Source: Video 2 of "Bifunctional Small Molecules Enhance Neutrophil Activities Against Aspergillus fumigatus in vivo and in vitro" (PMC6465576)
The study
The authors test two-part small molecules, an antifungal drug that binds the fungus joined to a formyl peptide that binds the receptor FPR1 on neutrophils. They film primary human neutrophils with the mould Aspergillus fumigatus in microfluidic devices.

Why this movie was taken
It is one of the chemotaxis-chamber recordings, listed as neutrophils with A. fumigatus plus C-001 (caspofungin linked to formyl peptide; 10 nM in the methods). Conidia (spores) expressing red fluorescent protein are loaded into small chambers; neutrophils are loaded in a separate central well and can reach a chamber only through narrow migration channels. Red is the fungus; the grey image shows cells and device walls. The methods stain the cells with Hoechst (blue), but blue is not obvious in the two frames checked. Single panel, 10x time-lapse at 37°C; printed clock 5 to 1082 min; scale bar 50 µm.

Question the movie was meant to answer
What do the neutrophils and the fungus do in and around the chamber over about 18 h?

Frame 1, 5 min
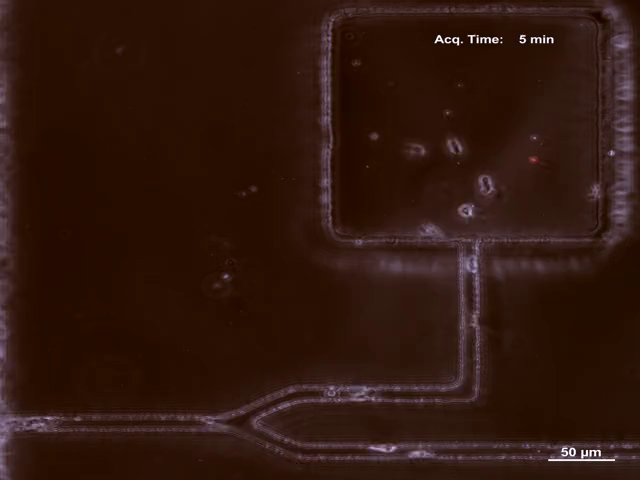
Human neutrophils are being tested here against *Aspergillus fumigatus*. A conidium that escapes killing swells, germinates and extends a hypha that soon becomes too large for one neutrophil to engulf, so recruitment speed and cell number matter. Neutrophils crawl by actin-driven protrusion at the front and myosin contraction at the rear, steered by receptors such as FPR1, which senses formyl peptides, normally a sign of bacteria or damaged mitochondria. C-001, if present, should bring that signal to the fungus, because caspofungin targets the enzyme that makes β-glucan in its wall. Caspofungin alone can also stunt hyphae, so poor growth would not by itself prove neutrophil killing.

Recruitment is already under way at 5 min. About five probable neutrophils, some elongated as crawling cells are, occupy the chamber; another fills the channel just below its entrance, and more are squeezed along the path behind. Cells also occupy the branch that bypasses the chamber, so this frame cannot separate attraction to the fungus from general migration. RFP marks one small fungal body with a faint streak, possibly a short germ tube or blur. No neutrophil touches it yet, and no hyphal network exists. The small unlabelled specks could be dim conidia or debris.

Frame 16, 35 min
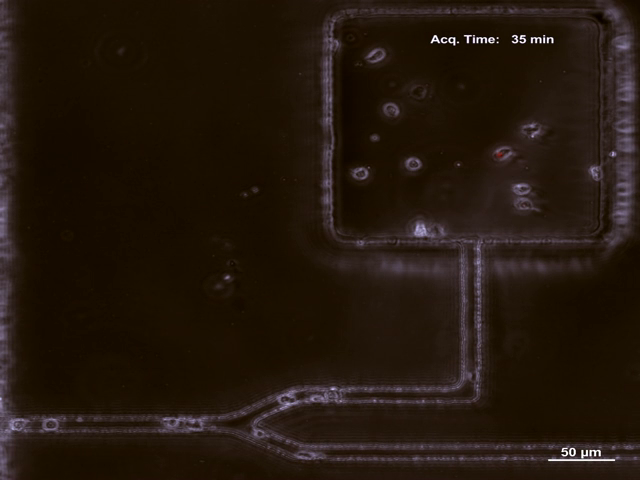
A neutrophil has captured the fungus, probably by engulfing it. At 20 min the RFP-marked body still lay free where it started, but by 35 min it sits within a neutrophil's outline about 27 µm away, so the cell is apparently carrying it. This two-dimensional view cannot exclude surface attachment. Neutrophils are known to wrap actin-driven membrane around conidia, then attack them with oxidants and granule contents; RFP persists here, so killing is not shown. A second neutrophil covers the site of the nearby unlabelled speck, which may also have been taken up.

The chamber population has roughly doubled to about eleven. Several cells bunched at the entrance at 20 min, one trailing a long tail, likely a rear slow to detach. New arrivals fill both branches, and many chamber cells are far from the fungus, so directed attraction remains unproven. The earlier possible germ tube now looks more like blur, since neutrophils show similar streaks in the same direction.

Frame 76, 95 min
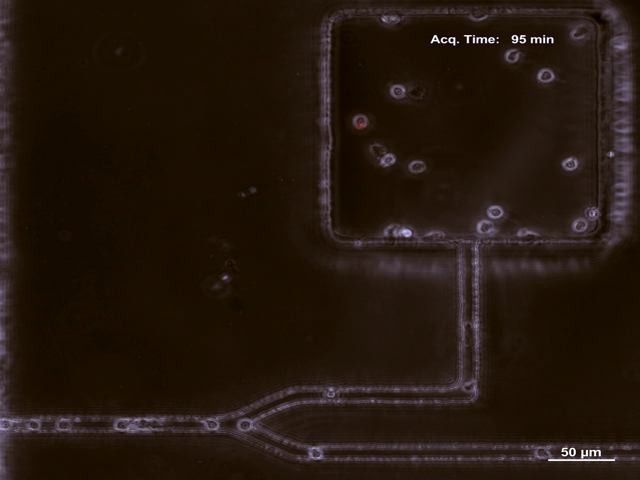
The neutrophil holding the fungus transports it across the chamber and keeps it compact. By 50 min the RFP signal has moved about 125 µm to the far side wall, an average of at least 8 µm/min, well within the known neutrophil crawling range. It then shifts along the wall, stays put from 65 to 80 min, and at 95 min lies within a rounded cell just off the wall. This makes firm capture, probably engulfment, more likely, although a handover between cells could be missed at 15 min intervals. Persisting RFP with no germ tube shows containment so far; early dormancy or caspofungin could also explain the lack of growth.

Recruitment nearly doubles the chamber population to roughly 18 to 20, mostly by 65 min, then levels off although the channels remain occupied. Arrivals may have slowed, or exits may balance them. The cells spread out, many along the walls, rather than swarming around the fungus-bearing cell; engulfment may hide the target and limit LTB4 relay signalling, known from other swarming studies.

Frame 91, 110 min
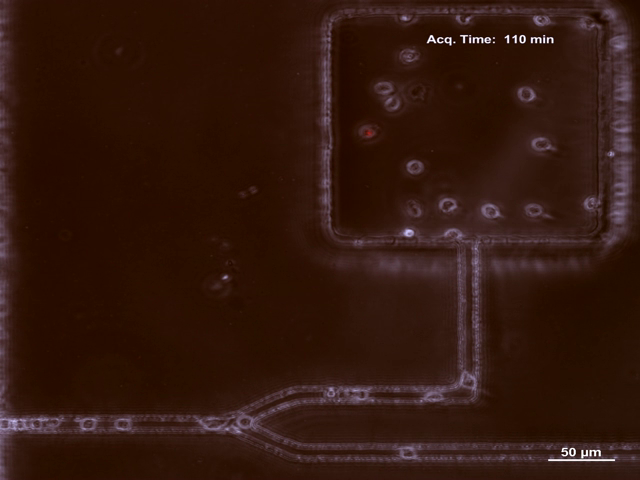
The neutrophil holding the fungus has moved little and still confines it. By 110 min the RFP-marked body lies within the cell about 10 µm from its 95 min position, still compact and without a hypha, which fits continued containment but not proven killing. RFP brightness is hard to compare with 95 min because the background in that channel has risen.

The other neutrophils keep patrolling: several have left the entrance-side wall for the interior, while the total stays near 18. No cluster has formed around the carrier, and the cells show no common heading toward it. The tails seen beside cells in the half farther from the fungus all point the same way, as did the streak beside the free conidium at 5 min, so they are probably optical and say nothing about migration direction.

Supply continues, with more cells in the chamber branch than at 95 min and others queued behind the fork. A steady count therefore probably reflects slow entry or entry balanced by exit, not exhausted supply.

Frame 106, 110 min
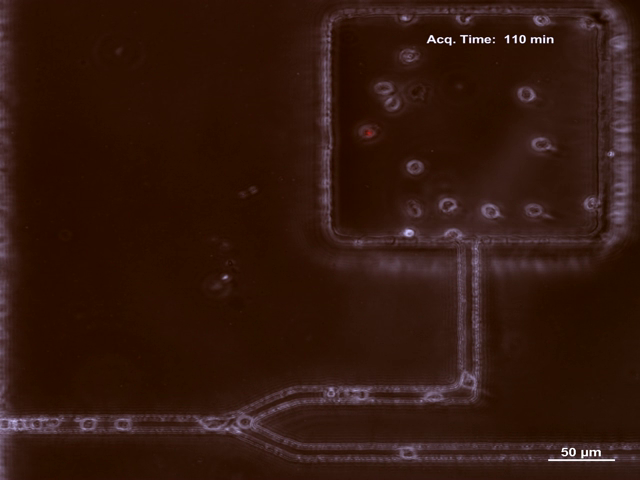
The system shows no new behaviour here, because no experimental time has passed: the clock still reads 110 min, and every neutrophil, in the chamber and in the channels, keeps the same position and outline. The movie is repeating one acquired image, so this stillness does not mean that the neutrophils have stopped crawling or that the channels are blocked.

For the same reason, the RFP-marked fungus, still compact within its neutrophil, adds no evidence for longer containment, killing or caspofungin-limited growth. Whether the carrier keeps hold of it, and whether the other neutrophils gather around that cell, can only be judged once the clock advances.

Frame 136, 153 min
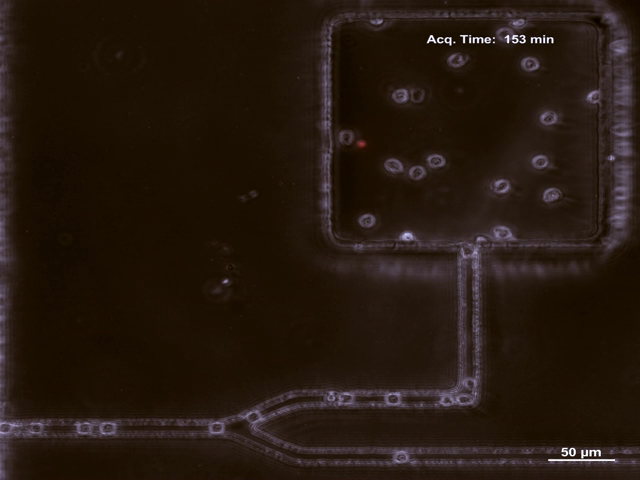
The neutrophil holding the fungus appears to be losing its grip. The RFP-marked body lay within the cell at 110 min, at its edge at 123 and 138 min, and just outside its outline by 153 min, as the cell shifted about 15 µm toward the side wall. It may have expelled the fungus, or be dragging it on a thin rear. Attachment to the surface would also fit, so my earlier preference for engulfment is weaker; delay or misalignment between channels could exaggerate the gap. The fungus still forms no hypha, but persisting RFP does not show whether it is alive.

No other neutrophil has taken over, though several patrol within about 30 to 50 µm, so any attractant from the fungus is not producing a swarm. The population holds near 18 to 20 while cells still pass through the entrance channel. Farther from the entrance, one neutrophil has settled beside a faint body that has not moved since about 20 to 35 min, probably an early arrival that is dead, dying or stuck out of focus.

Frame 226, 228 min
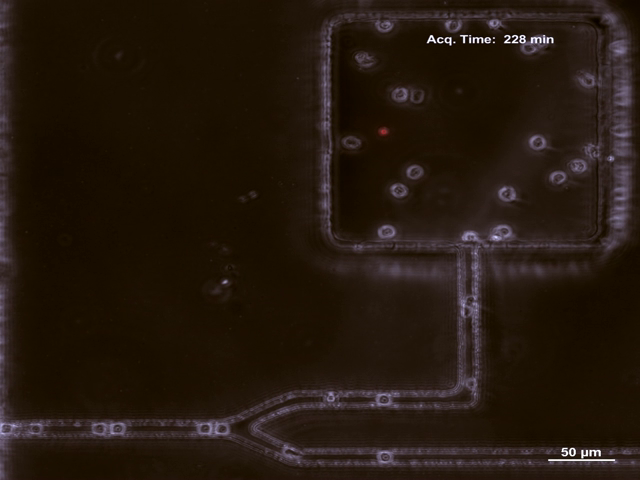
The neutrophils have released the fungus and do not retake it. Between 153 and 168 min the RFP-marked body moves about 17 µm off the side wall, probably dragged or pushed, and three neutrophils stand within about 10 to 20 µm of it. By 198 min they have dispersed, and the body stays put through 228 min with no cell outline around it. The earlier capture was therefore not lasting: either a neutrophil expelled the conidium, or it had only been held at the surface, which now looks at least as likely as engulfment.

The fungus, though exposed, forms no germ tube, but it may be waking. Its RFP signal rises by about 30% from 153 to 228 min, mostly after 183 min, while the background is steady and no cell covers it. New protein synthesis would do this and would argue against a killed conidium; a small focus change remains possible. Width barely changes, so swelling is not yet shown, and damage by neutrophils or caspofungin could still slow it.

The chamber still holds about 18 to 20 neutrophils, and one cell passes the fork into the bypass, so attraction looks weak.

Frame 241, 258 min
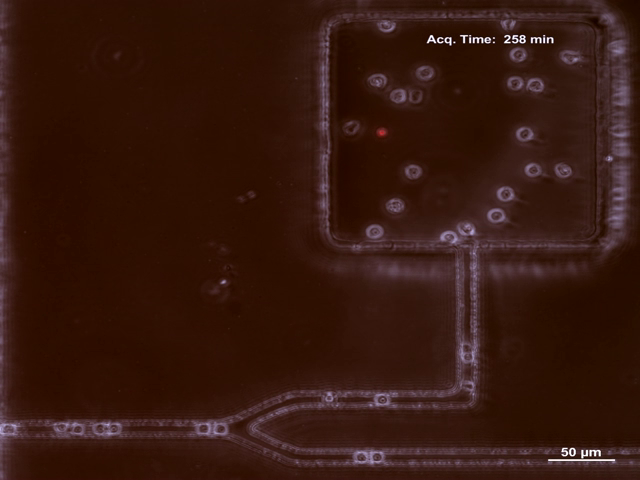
The neutrophils continue to patrol locally and ignore the exposed fungus. The RFP-marked body stays where it was released, still compact, and the nearest neutrophil remains about 23 µm away without contacting it. Another nearby cell ends 15 to 20 µm closer, but several barely move, so this looks more like slow searching than a gradient drawing the group in. Receptor desensitisation, weak attractant release or ageing of the cells could each explain it. The fungus forms no germ tube with no neutrophil attached, so physical confinement is not what holds it back. Its RFP signal does not fade and creeps up further by 243 min, which fits slow early germination better than a dead conidium; the background change at 258 min limits a later comparison.

Net entry has nearly stopped, with about 19 to 20 cells in the chamber. Two neutrophils in contact back about 35 µm down the entrance channel by 243 min and then stop; another advances along the bypass until it meets a stationary cell, while the supply queue gains a cell.

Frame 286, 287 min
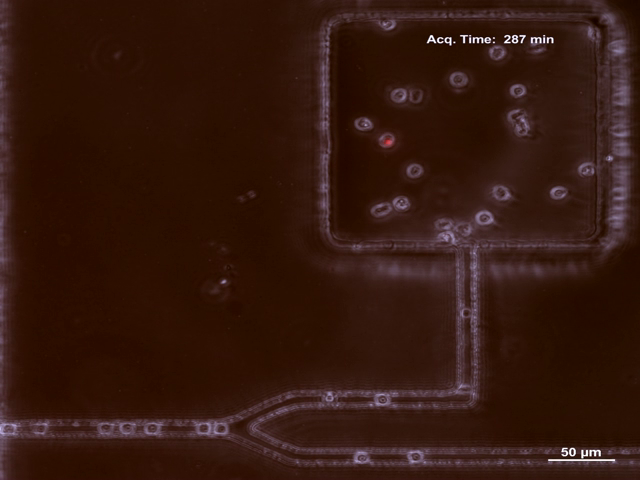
A neutrophil has recaptured the exposed fungus, so the cells had not lost the ability to respond to it. The most likely captor is the neutrophil that stood about 23 µm away: by 271 min its old position is empty, and an elongated cell lies over the RFP-marked body at the release site. By 287 min a rounder cell encloses the signal about 8 µm further on, which suggests grip or uptake. Recognition probably works at contact, through wall sugars or opsonins; short-range FPR1 guidance or a chance encounter could have brought the cell there. The fungus remains compact without a hypha.

A second neutrophil also comes to within about 22 µm, but no swarm forms. Other cells meet in a pair about 100 µm away and gather three-strong at the entrance, so clustering is not specific to the fungus. The chamber count stays near 20.

In the bypass, both neutrophils advance together, then separate, so the cell I called stationary was only pausing.

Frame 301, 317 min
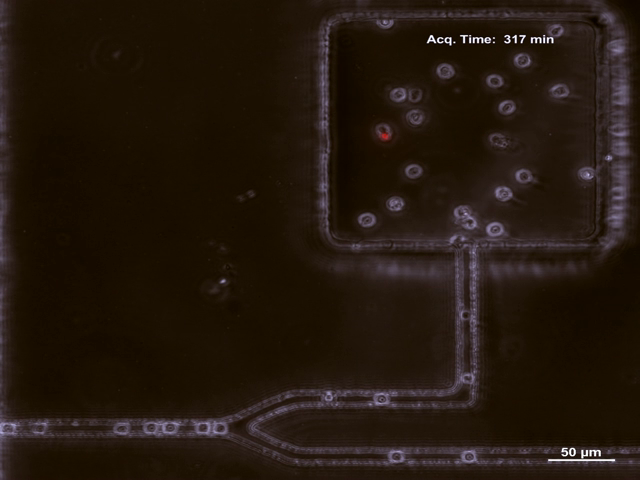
The recaptured fungus stays tied to a neutrophil, but its hold again looks superficial. The RFP-marked body shifts about 9 µm by 302 min, within a cell, then about 9 µm back to a cell's rim by 317 min. That fits a neutrophil dragging a surface-bound conidium at least as well as full engulfment, and is how the first release began. A neighbour within about 20 µm at 302 min ends roughly 25 µm away on the other side, apparently passing without competing, although the two cells could have exchanged the fungus between frames. The fungus still forms no germ tube.

Neutrophils elsewhere keep searching locally. The distant pair separates, leaving one irregular, granular cell that may be stressed or dying. Three remain near the entrance, and the chamber still holds about 20, so recapture has triggered no swarm.

Traffic looks more like local crowding than a directed advance: queued cells close up behind two stationary leaders at the fork, most cells in the chamber branch stall, yet both bypass cells advance about 25 to 40 µm.

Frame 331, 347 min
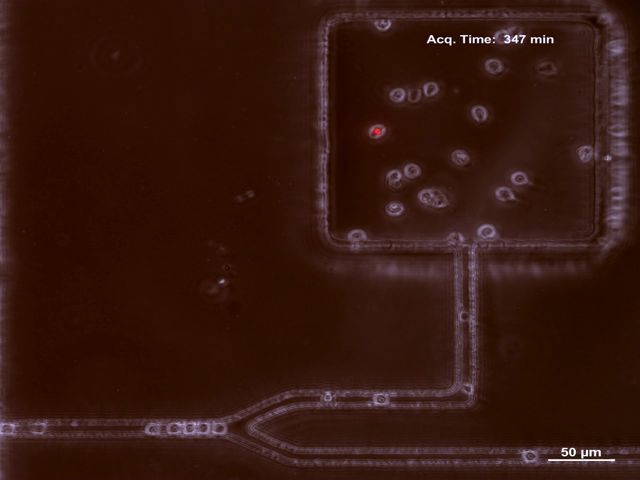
The neutrophil holding the fungus has a more secure grip than my last note suggested. The RFP-marked body moves about 11 µm with its cell by 332 min, then about 5 µm back by 347 min, ending central within a compact outline. Engulfment regains ground over surface dragging, though RFP lying above or below the cell would look similar. It forms no germ tube, but killing remains unproven.

Near the entrance, two neutrophils join into a granular body that moves about 30 µm inward; they may be adhering, or one may be engulfing a dying partner. It remains about 65 µm from the fungus, and a nearer neutrophil crawls past the carrier, so no swarm forms. The granular cell I suspected of dying has left its site, so it was probably motile.

Both bypass neutrophils advance roughly 85 to 110 µm by 332 min, then the trailing one slows after the leader leaves view. Chamber-branch cells stall and the queue tightens, again arguing against strong attraction to the chamber.

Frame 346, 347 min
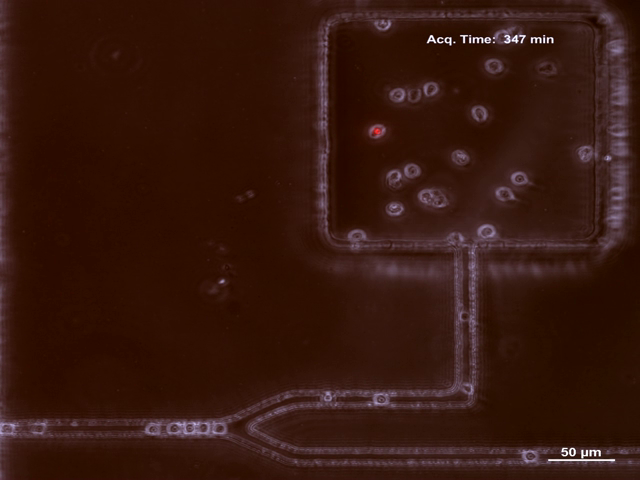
The neutrophils and fungus show nothing new, because no experimental time has passed: the clock still reads 347 min, and every cell in the chamber, both branches and the queue at the fork keeps its position and outline. As at 110 min, the movie is repeating one acquired image, so the stillness does not mean that the neutrophils have stopped crawling or that the channel cells are jammed.

The RFP-marked fungus, still compact within its neutrophil's outline, therefore adds no evidence for a firmer hold, killing or caspofungin-limited growth. The granular body near the entrance is equally unresolved: adhesion between two neutrophils and engulfment of a dying partner both remain possible. Later time points could help, by showing whether that body splits into two motile cells and whether the carrier keeps the fungus as it moves.

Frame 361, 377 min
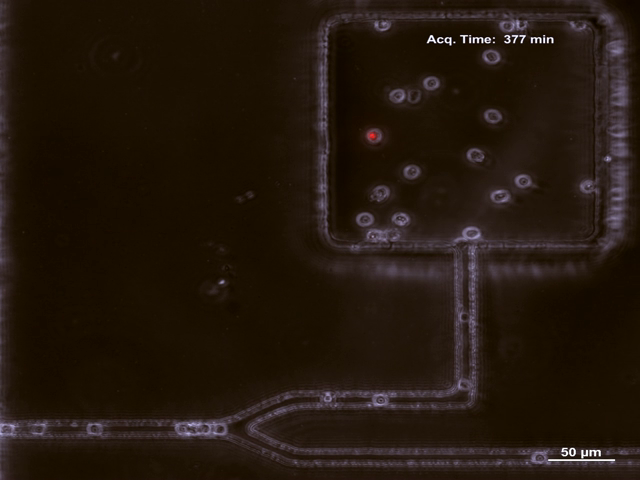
The neutrophil holding the fungus keeps hold of it while barely migrating. The RFP-marked body shifts only about 4 µm and still lies inside a rounded outline at 377 min, slightly off-centre. This favours stable uptake over loose dragging, though surface attachment remains possible. It forms no germ tube. RFP above the local background has not faded under the neutrophil, and is about a fifth higher than at 317 min, when the background was the same, so nothing here suggests killing.

The granular body near the entrance has probably separated into two motile neutrophils. By 362 min its site is empty and the nearby corner group has gone from three cell outlines to five. This makes temporary adhesion more likely than engulfment of a dying partner. That group, including a close pair on the wall at 377 min, stays roughly 40 µm or more from the fungus, so contact between neutrophils still occurs without a swarm on the target.

The last queued cell apparently retreats about 40 µm from the fork by 362 min, the bypass cell moves back then forward, and chamber-branch cells stall, suggesting weak directional guidance. The chamber still holds about 20.

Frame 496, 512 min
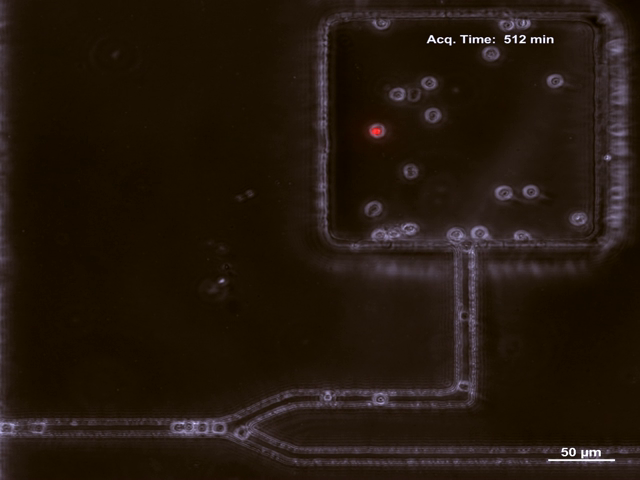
The captured fungus is probably germinating inside its neutrophil. Its RFP signal nearly doubles from 377 to 512 min against a steady background, and the body widens from about 3.5 to 4.5 µm after about 440 min. Losing focus would widen it but dim it, so growth fits better. In other work conidia leave dormancy by swelling evenly before they form a germ tube (PMC10449517); that would make this a living fungus, held but not killed. Contents leaking into the host cell remain possible. No germ tube projects beyond the carrier, which wanders up to about 15 µm and ends about 4 µm from its start. The sustained hold further favours engulfment.

Other neutrophils still do not reinforce it: one comes within about 20 µm at 437 min, then ends roughly 40 µm away. Several settle along the entrance-side wall, and the count stays near 20.

One queued neutrophil enters the chamber branch by 467 min and by 482 min reaches a small body that has sat there unmoved since the first frame. By 512 min it has apparently backed out to the bypass mouth, while the trailing cell joins the queue. Stalled cells farther along may obstruct this route, so low entry need not mean weak attraction, as I had suggested.

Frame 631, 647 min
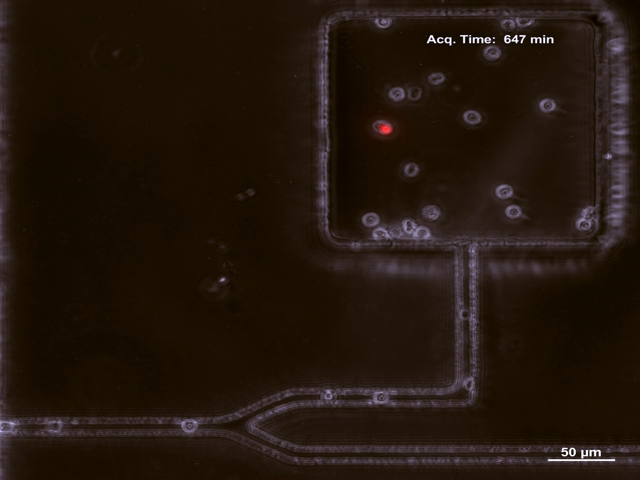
The neutrophil still confines the fungus, but the fungus goes on swelling inside it. The RFP signal climbs by about a third from 512 min, mostly before 572 min, and the body widens from about 4.5 to more than 5 µm across. Its outline stretches at 527 min and rounds up again by 557 min, so orientation or the carrier's shape adds to the changes, but the lasting rise in both width and signal is what continued isotropic growth would give. By 647 min it has shifted only about 7 µm and lies toward one end of an elongated carrier, as it did before the first release. No hypha emerges; uptake, damage or caspofungin could each be delaying that.

The queue at the fork empties into the bypass. One neutrophil pauses at the chamber-branch mouth at 557 min, but by 572 min three cells have travelled together about 200 µm along the bypass with one behind; all are gone by 617 min, and a few remain upstream. Stalled cells in the chamber branch may raise its hydraulic resistance, which turns following neutrophils into the other branch in other devices (PMC7220926); flow could also carry the train.

Inside, about 20 neutrophils remain, clustering along the entrance wall and in a corner, away from the fungus.

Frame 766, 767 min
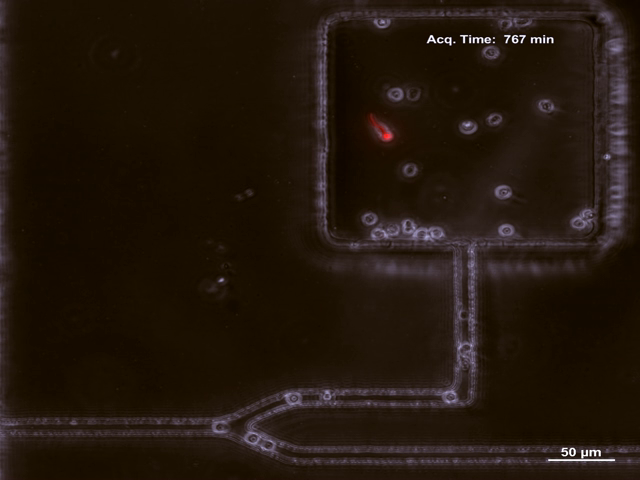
The captured fungus has germinated, so neither capture nor caspofungin, if present, sterilised it. The RFP-marked body stops swelling and draws out: it is already about 8 by 5 µm at 677 min, inside a carrier that is also elongated, shows a distinct extension by 722 min and reaches about 20 µm by 767 min, as a bright base with a thin extension beside the carrier. This fits a conidium switching from even growth to a polarised germ tube, which is stretching or breaching its host. It also supports reading the earlier brightening as fungal activation, and rules out a dead conidium.

The other neutrophils do not respond: the nearest, roughly 25 µm away, stays put, one crawls to another cell instead, and others settle at the entrance wall.

In the channels, a fresh group reaches the fork by 737 min. Some cells enter the chamber branch and pass the small fixed body there, and stalled cells advance. Blockage was therefore only partial. Renewed attraction is possible, but two others take the bypass.

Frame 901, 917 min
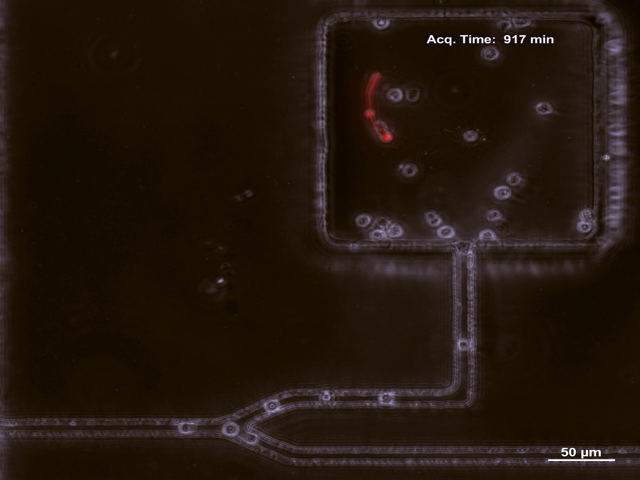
The fungus has escaped confinement as a growing hypha. It lengthens steadily from about 20 µm to just over 50 µm, roughly 13 µm/h, from a base that stays fixed within the carrier's position, which fits polarised tip growth driven by vesicle delivery and new wall synthesis. Any caspofungin present has therefore not stopped extension. By 917 min, RFP is patchy near the base with a bright swelling at the bend, and the carrier looks granular; the neutrophil may be dying, or the hypha may be damaged locally or starting a branch.

Other neutrophils fail to contain it. Two or three enter the chamber by 797 min, but two that climb the side wall at 827 min turn back, and a pair about 20 µm from the hypha stays put. Another shrinks amid scattered specks by 917 min, suggesting lysis or fragmentation rather than an effective attack.

In the channels, several cells retreat, one by nearly 50 µm along the chamber branch, so the renewed attraction I raised does not persist; slow backflow could contribute.

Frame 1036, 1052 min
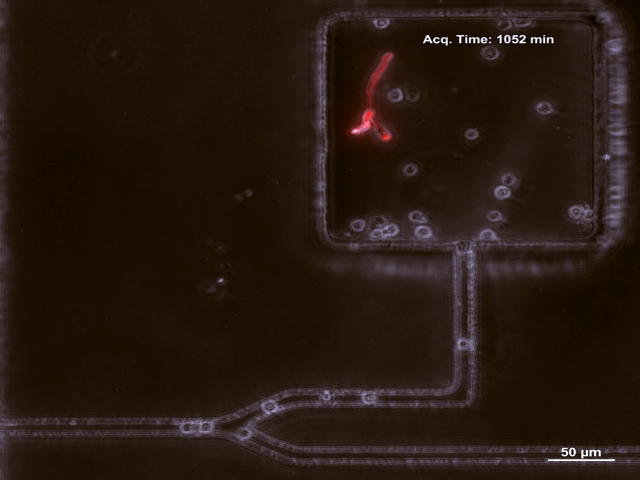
The fungus has branched and is now spreading as a young mycelium. The swelling at the bend, which I thought might be local damage, was an emerging branch: it enlarges by 962 min, projects by 977 min and reaches about 20 µm from the bend by 1052 min. The main hypha lengthens by another 18 µm to roughly 70 µm, almost all before 1007 min, then slows as the branch grows. The fungus may be redirecting wall-building vesicles to the new tip, though growth out of focus could look similar. Any caspofungin present has not stopped growth; whether it slows it needs an untreated control.

The original carrier is no longer distinct from the base of the hypha, so it has probably collapsed or died. The nearby pair stays put, so no neutrophil engages either tip. A few near the entrance still shift by 10 to 20 µm, so some remain motile, but most barely move, suggesting ageing or exhaustion. In the channels several cells drift back, one about 18 µm into the queue, which keeps weak backflow plausible.

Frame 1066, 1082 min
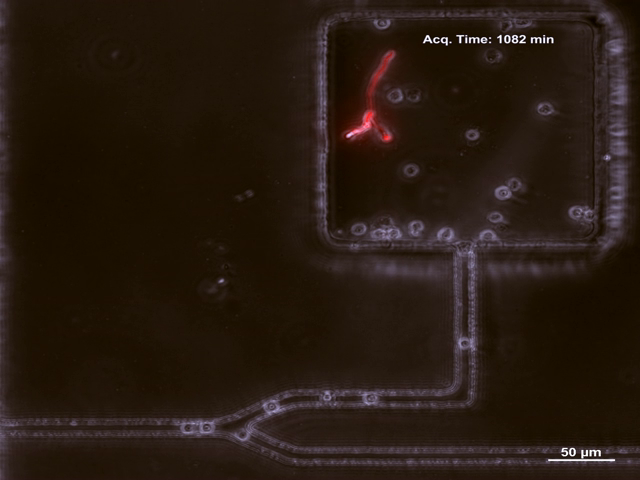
The fungus now puts most of its visible growth into the branch. The branch lengthens by about 4 µm, to roughly 24 µm, a little slower than the earlier main-hypha rate, while the main tip gains only about 2 µm. This strengthens the idea that wall-building vesicles are going to the new tip, although main-tip growth out of focus is still possible. The bright body at the other end of the base, probably the original conidium with carrier remains, does not lengthen.

The neutrophils still leave both growing tips untouched, and the nearby pair does not move. One crawls about 15 µm along the entrance-side wall toward the exit and a few others shift by 5 to 10 µm, so some remain motile but not toward the hypha.

Channel cells stay put, so this interval gives no support for continuous backflow. Over about 18 h, neutrophils reached and held the fungus but did not sterilise it; whether they or any C-001 delayed germination needs untreated controls.

